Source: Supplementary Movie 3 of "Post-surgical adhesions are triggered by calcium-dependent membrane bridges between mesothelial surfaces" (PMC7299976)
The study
Surgical adhesions are scar bands that abnormally join organ surfaces. The authors model their earliest stage in culture with Met-5A, a human mesothelial cell line (mesothelium is the cell layer lining internal organs), grown on beads or as flat monolayers and exposed to an adhesion-inducing stress, usually 15 min of drying in air.

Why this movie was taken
It is part of the basic description of stressed mesothelial cells. Stressed Met-5A cells grown as a monolayer were filmed live by confocal microscopy. Cells stably express a membrane-bound fluorescent protein, either green (eGFP) or red (the movie legend says mCherry, the main text dTomato). Places with both signals look yellow to whitish. Single panel; no unstressed control is shown. The stress is not named for this movie, and the time between stress and first frame is not given. The printed clock runs from 0 to about 39 h 35 min over 96 frames (about 25 min per frame if evenly spaced). Scale bar 20 µm.

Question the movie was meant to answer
How do the shapes and membranes of stressed mesothelial cells behave over time, and how do the cells interact with their surroundings?

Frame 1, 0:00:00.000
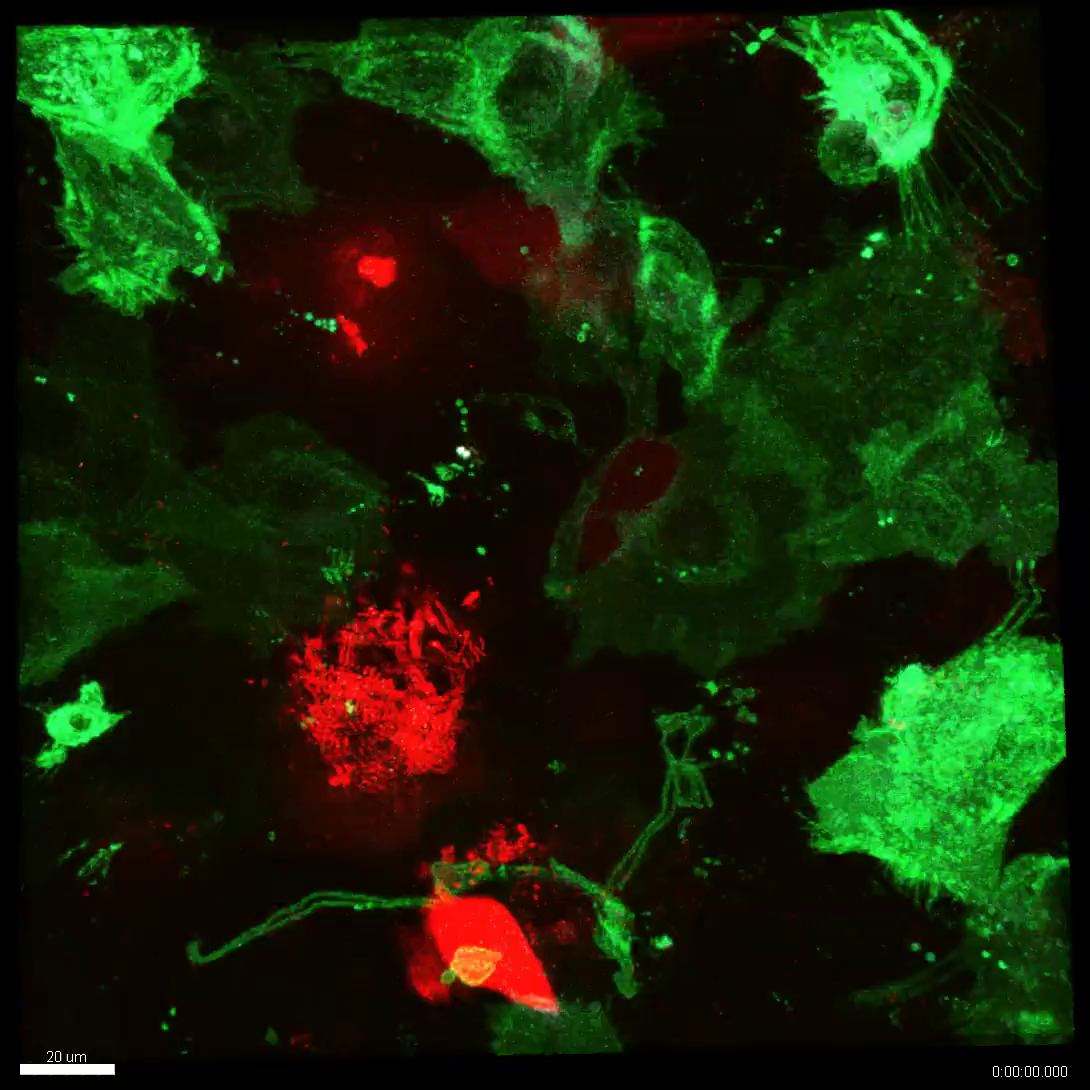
Met-5A cells stand in for mesothelium, which normally lines organs as a thin, junction-linked sheet whose lubricated, microvillus-bearing surface keeps neighbouring organs sliding apart. Adhesions are thought to begin when injury makes that surface sticky, so the movie asks what stressed cells do with their membranes. Each cell carries membrane-bound eGFP or a red fluorescent protein, so contact or mixing between differently labelled cells can be traced.

The cells are already far from a uniform sheet. Some eGFP cells remain broad and flat, while one rounder cell is anchored by straight, fine fibres, probably retraction fibres left as its edge pulled back. An mCherry/dTomato cell bears a dense tangle of rod-like membrane projections. Long, paired eGFP strands, some about 50 µm, run past a bright mCherry/dTomato cell with no obvious parent body; they could be outlines of thin processes or remnants of a withdrawn cell. That cell also overlaps an eGFP-positive body about 10 µm across, which may lie on it or inside it. Small ring-shaped vesicles and fragments suggest membrane shedding or cell damage.

Expression varies greatly, so dark areas may hold dim cells rather than gaps. Without an unstressed control, this frame cannot assign these shapes to stress.

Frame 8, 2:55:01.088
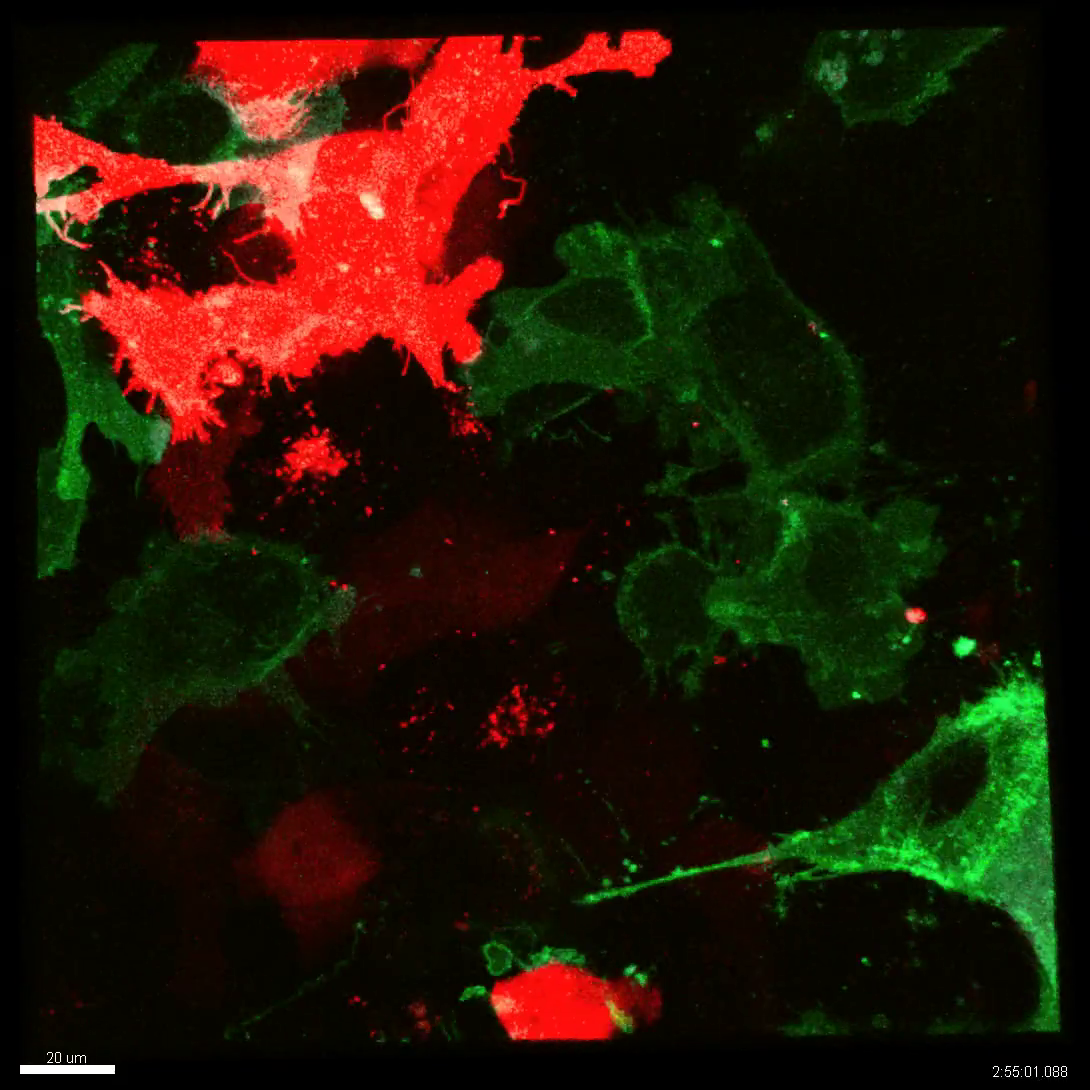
The mesothelial cells are remodelling and repositioning within hours. A strongly mCherry/dTomato-positive cell, first only haze and compact spots, comes into view by 1:15 as a lobed body about 45 µm across. It then sends out broad, filopodia-fringed arms until it and a same-label neighbour cover roughly 100 µm. The early blur suggests a rounded cell above the focal volume settling down, although entry from outside the field is possible. Such spreading normally combines actin-driven protrusion with new adhesions. Speckled mixed signal already covers the cell at 1:15, before its arms reach eGFP neighbours, so some of it belongs to this cell or to mCherry/dTomato bleed-through. Brighter mixed patches appear where its arms then overlap eGFP cells, which shows close apposition, not fusion.

Near the opposite edge, a broad eGFP cell polarises and holds out a thin process 40-50 µm long.

In the first 25 min the fibre-anchored cell loses its fibres and rounds up, and the rod-like tangle vanishes. In that same step the eGFP signal falls by about a third across the field and nuclei become visible, so a focal shift away from the substrate could have hidden thin basal structures. The paired strands go on shortening and breaking up afterwards, which does favour transient remnants. The eGFP body gives way to small bodies around the bright cell's margin, weakening the case for stable internalisation. Without controls, none of this motility can be assigned to stress.

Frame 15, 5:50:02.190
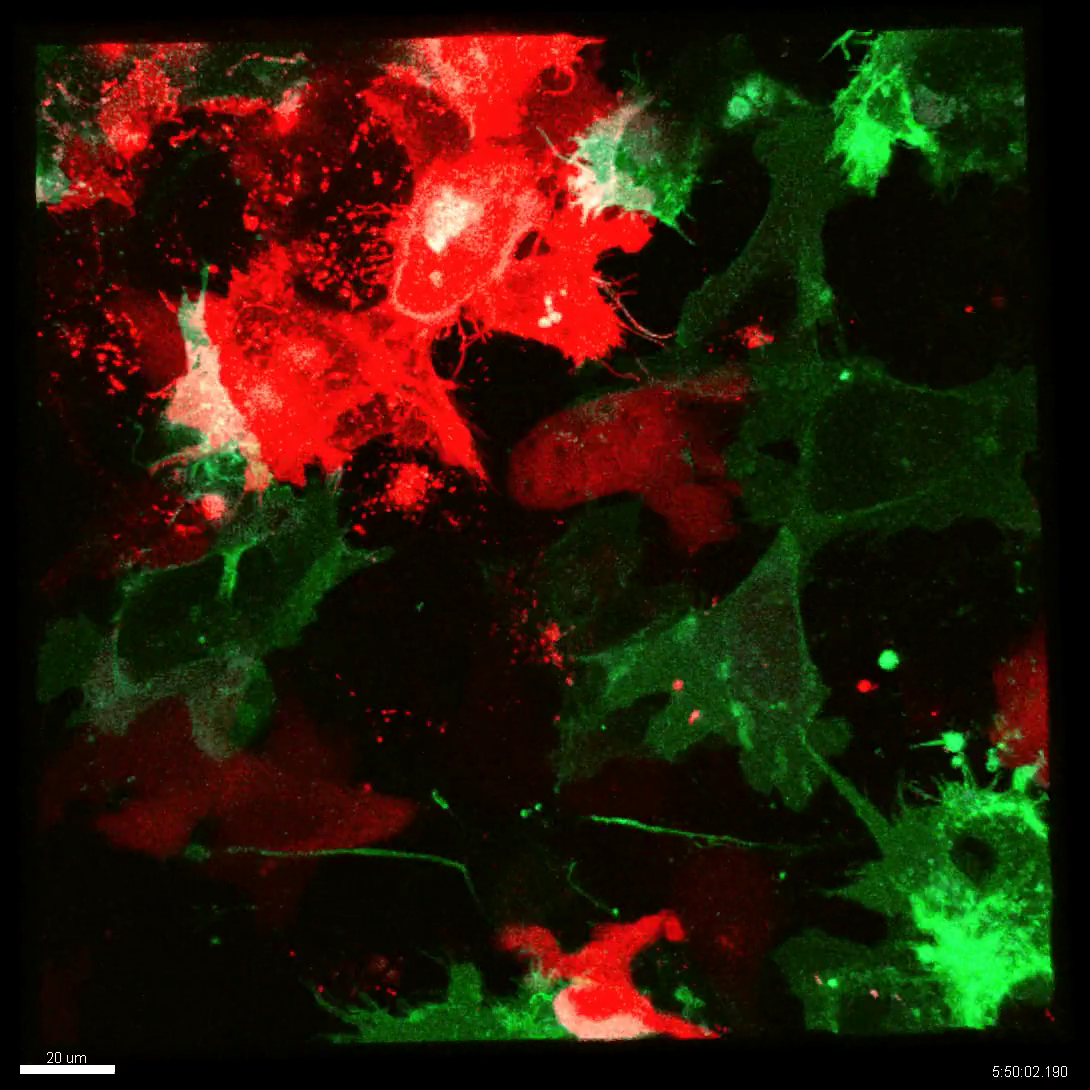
The mesothelial cells keep exchanging extensions for retractions, and withdrawal now leaves membrane behind. The strongly mCherry/dTomato-positive cell pulls back its broad arms, while another arm reaches the neighbouring eGFP cells, then retreats by about 5:25. Filaments and beaded fragments fringe the vacated ground, probably where adhesions outlast the contracting edge. A border now appears within its outline, so this mass probably contains overlapping cells. From about 4:10 a dual-signal cluster, about 10 µm across, persists in it; internalised eGFP membrane is possible, but saturation or bleed-through could mimic it.

The eGFP process noted earlier looks less like an advancing front: its tip stays roughly in place while the cell body retracts and grows dense projections, leaving a thin, apparently isolated strand. This shows one way parentless strands could form.

The central eGFP group loosens into stretched, angular cells that still touch, and a dimmer mCherry/dTomato cell moves in against them. Neighbours are changing, without evidence of fusion.

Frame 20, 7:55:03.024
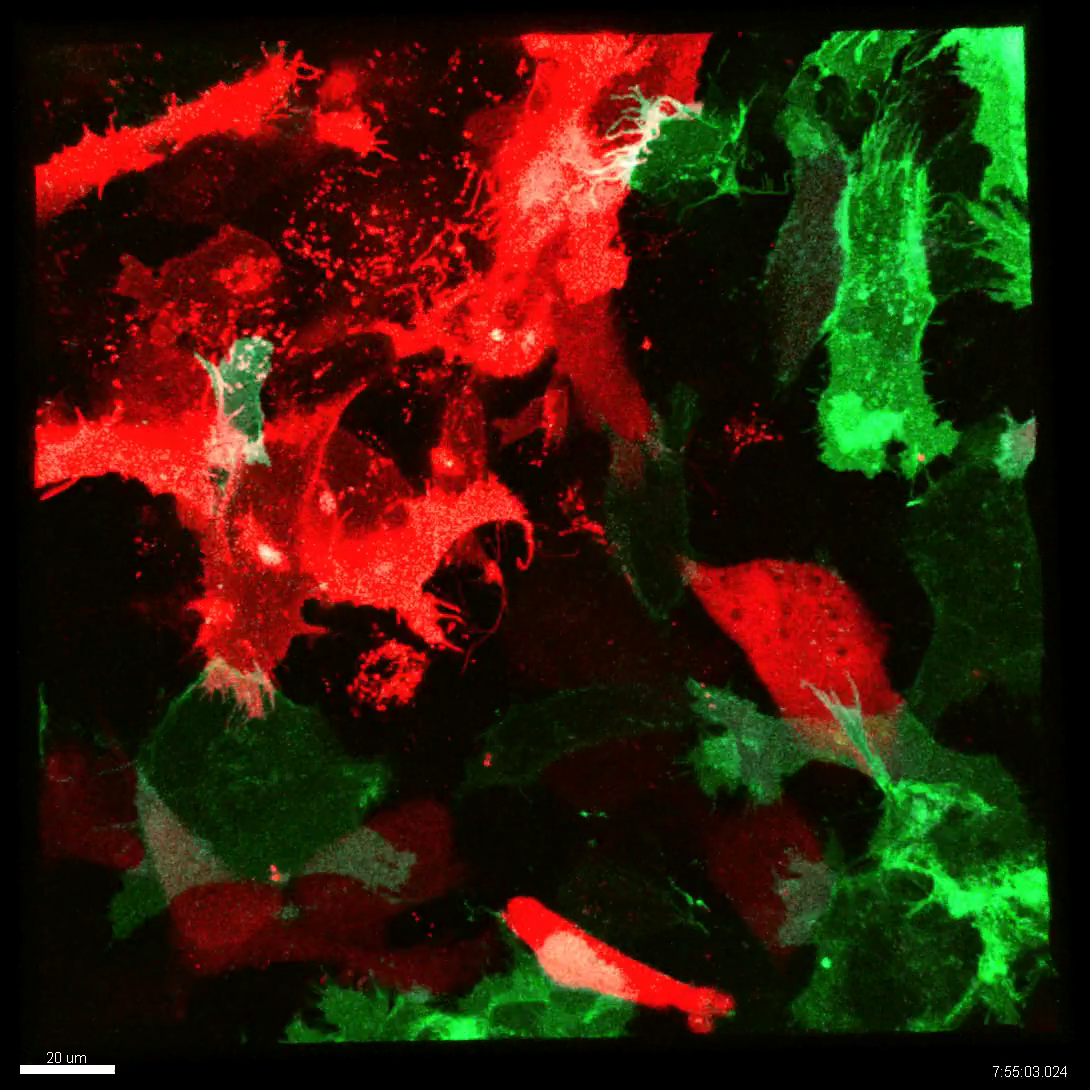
The mesothelial cells are migrating individually rather than re-forming a sheet. One bright eGFP cell enters the field and stretches into a column over 70 µm long, its blunt front advancing about 60 µm in two hours while fine fibres trail behind. This suggests protrusion at the front and slower rear detachment. The dimmer mCherry/dTomato cell travels about 50 µm in among the eGFP cells, which separate and rearrange around it.

The strongly labelled mCherry/dTomato mass thins and spreads apart into several outlines, supporting overlapping cells, and leaves fragments across vacated ground. Mixed signal moves with the contacts: an eGFP patch looks pure again where the overlap shifts, and an eGFP fringe appears mixed only across its mCherry/dTomato neighbour. That favours overlap over fusion.

The compact dual-signal cluster becomes diffuse by about 7:05, weakening the earlier case for a persistent internalised body, though small mixed spots remain. The long parentless eGFP strand shortens and disappears by 7:30, so such remnants can be short-lived.

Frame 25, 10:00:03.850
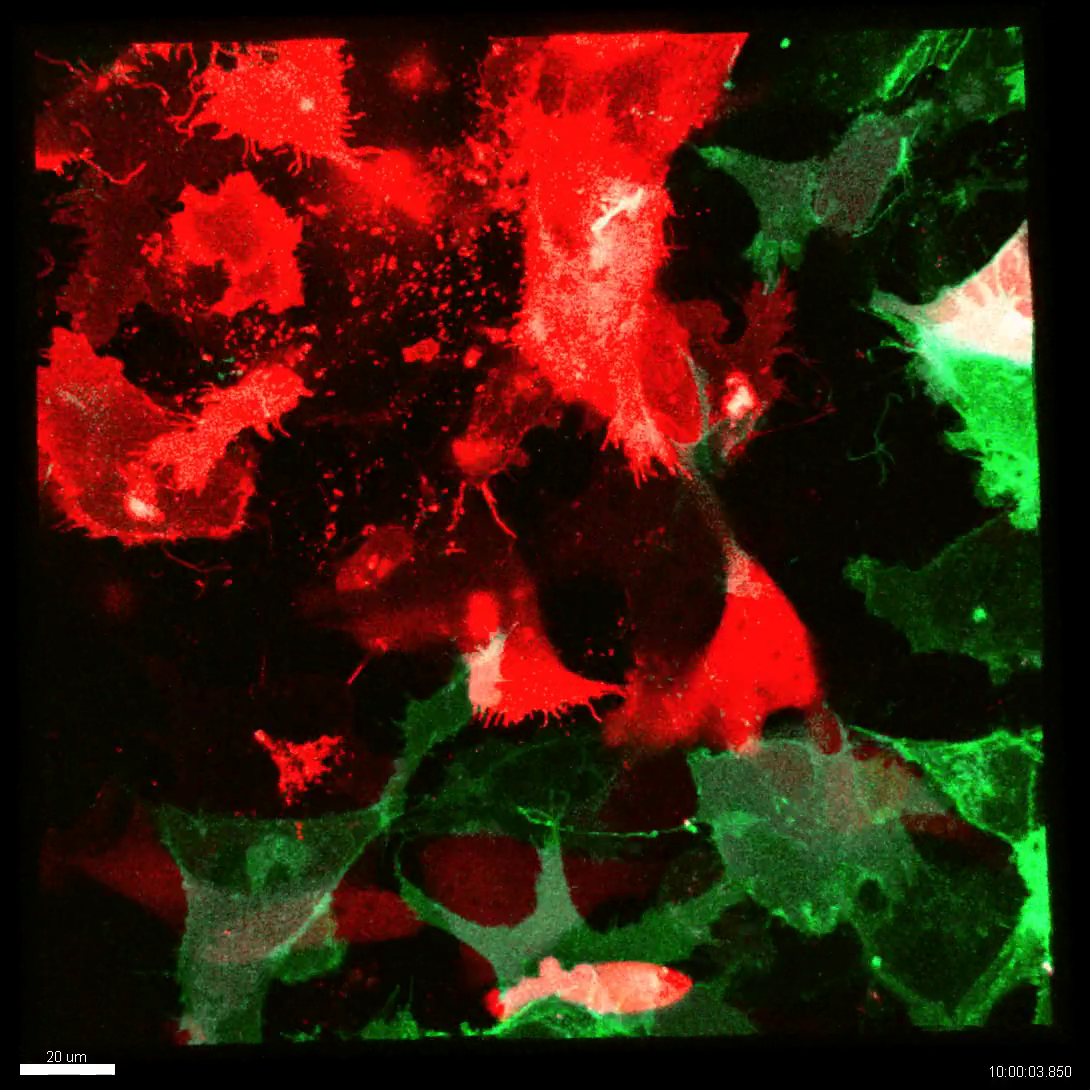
The mesothelial cells are breaking one cluster apart while making new overlapping contacts, and one separation leaves eGFP membrane on a neighbour. Near the top, an eGFP cell lays a comb of fine processes over the strongly mCherry/dTomato-positive mass. As it withdraws at 9:10, a bright mixed streak about 30 µm long lies across that mass, and at 10:00 about 20 µm of it remains with the eGFP cell clear of it. Torn adhesive processes or nibbling-like transfer (trogocytosis) could explain this; membrane merely lying on the surface remains possible.

The mass itself resolves into separate cells: some withdraw to the far side, while another crawls toward the eGFP group, throwing out and losing long, curling processes. By 10:00 it meets an eGFP arm, with mixed signal confined to their contact. Membrane fragments litter the ground between, consistent with adhesive remnants left by departing cells.

The eGFP column turns aside after about 8:45 and overlaps an mCherry/dTomato cell at the field edge, leaving branched fibres behind. The lower eGFP cells spread, and their concave, stretched arms form a loose network, so migration is not purely individual, as I put it earlier.

One bright mixed spot travels with its retreating cell, suggesting an internal or firmly attached compartment; saturation could still mimic eGFP uptake.

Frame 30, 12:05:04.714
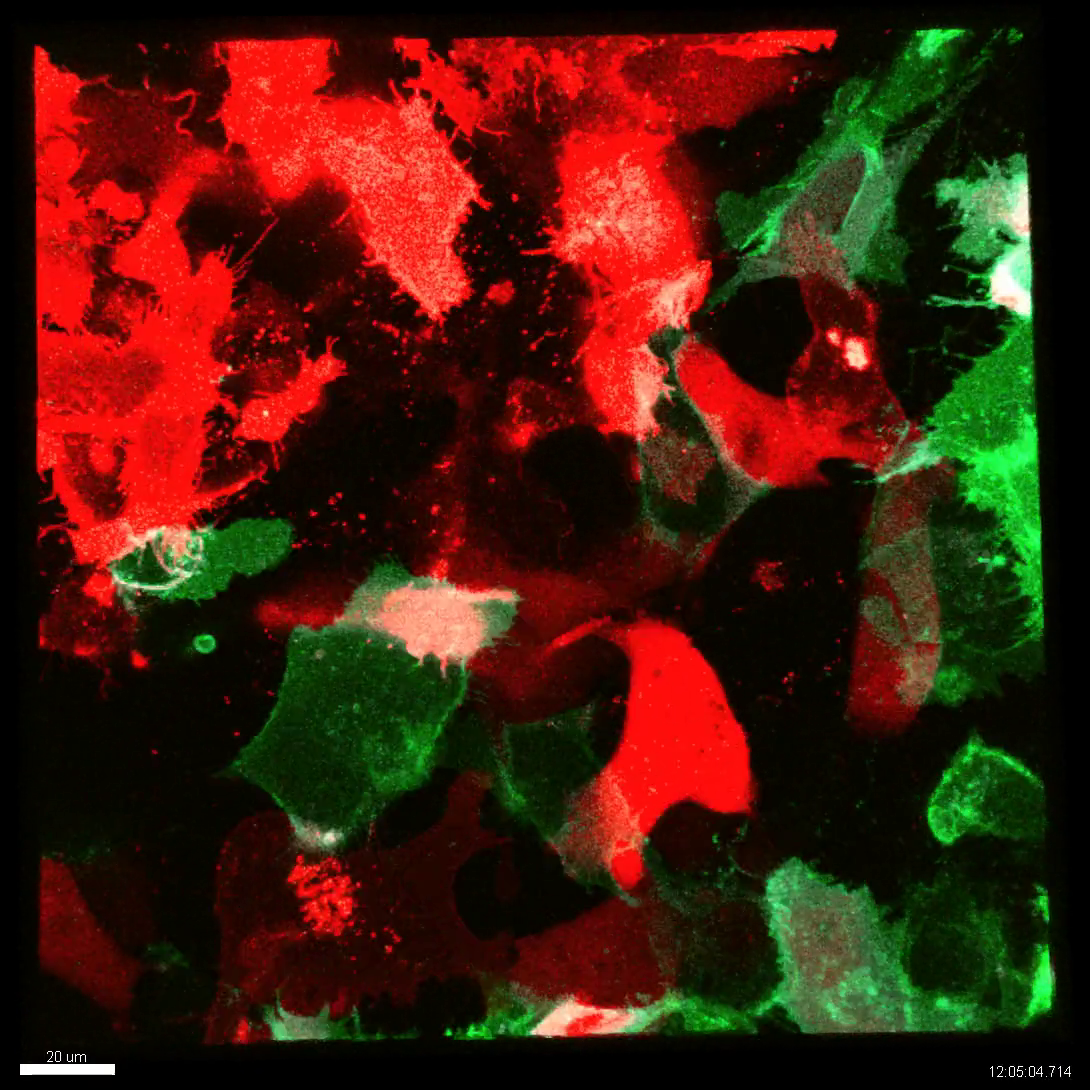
The mesothelial cells keep making contacts but not holding them. The loose eGFP network I described at 10:00 was short-lived: its arms thin and retract by about 11:15, and one eGFP cell gathers into a compact polygon that overlaps an mCherry/dTomato cell from 11:40. The smooth, bright mCherry/dTomato cell draws out its tapered link to the cells above until they visibly separate, overlaps one eGFP neighbour, leaves it, then overlaps another. Such turnover suggests protrusion without stable junctions, though junction proteins are unlabelled.

The eGFP streak left on the upper mCherry/dTomato mass breaks into bright spots by 10:25 and is no longer a distinct body by 10:50, so it was dispersed, shed or taken in rather than kept as a patch.

Elsewhere, a lobed mCherry/dTomato front advances about 40 µm over ground littered with membrane fragments, so vacated ground can be recolonised. Speckled mixed signal covers this cell's advancing body with no eGFP neighbour in reach, so mixed signal need not mark overlap; a cell carrying both labels or bleed-through from saturated mCherry/dTomato could produce it.

Bright mixed spots stay with a dim, moving mCherry/dTomato cell throughout, strengthening the case for an internal or firmly attached compartment; eGFP uptake remains unproven. At 12:05 an eGFP cell with curled, mixed-signal fibres appears abruptly beside the spreading mCherry/dTomato group, its origin unresolved.

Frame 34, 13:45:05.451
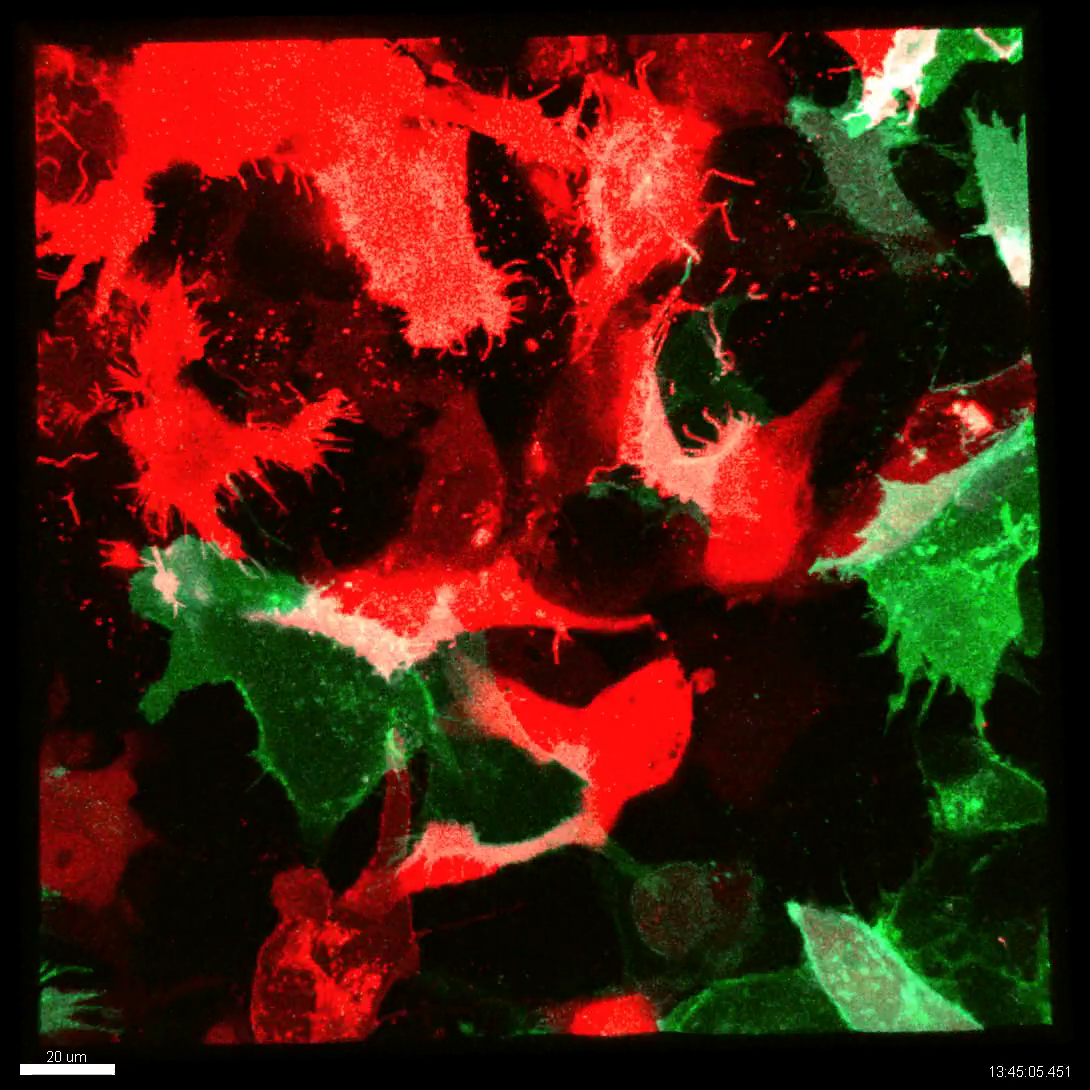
The mesothelial cells now sustain some contacts, so my claim at 12:05 that they do not hold them was too broad. The smooth mCherry/dTomato cell stays against its eGFP neighbour throughout and changes from a crescent to a forked shape. Its lower arm, about 40 µm long by 13:20, follows the neighbour's rim, and a shorter upper arm follows by 13:45. Mixed signal stays at that rim, consistent with overlap along the border and probably protrusion guided by the neighbour's edge.

Other cells converge here. The eGFP cell that appeared at 12:05 loses its curled fibres and moves against the polygonal eGFP cell, while another mCherry/dTomato cell spreads along its opposite border. A third narrows below and reaches it with a thin process.

Elsewhere, the mCherry/dTomato group splits, leaving a spiky cell and scattered filaments. An eGFP-to-mCherry/dTomato link thins to strands at 12:55, then leaves fragments. The mixed spots still travel with their cell.

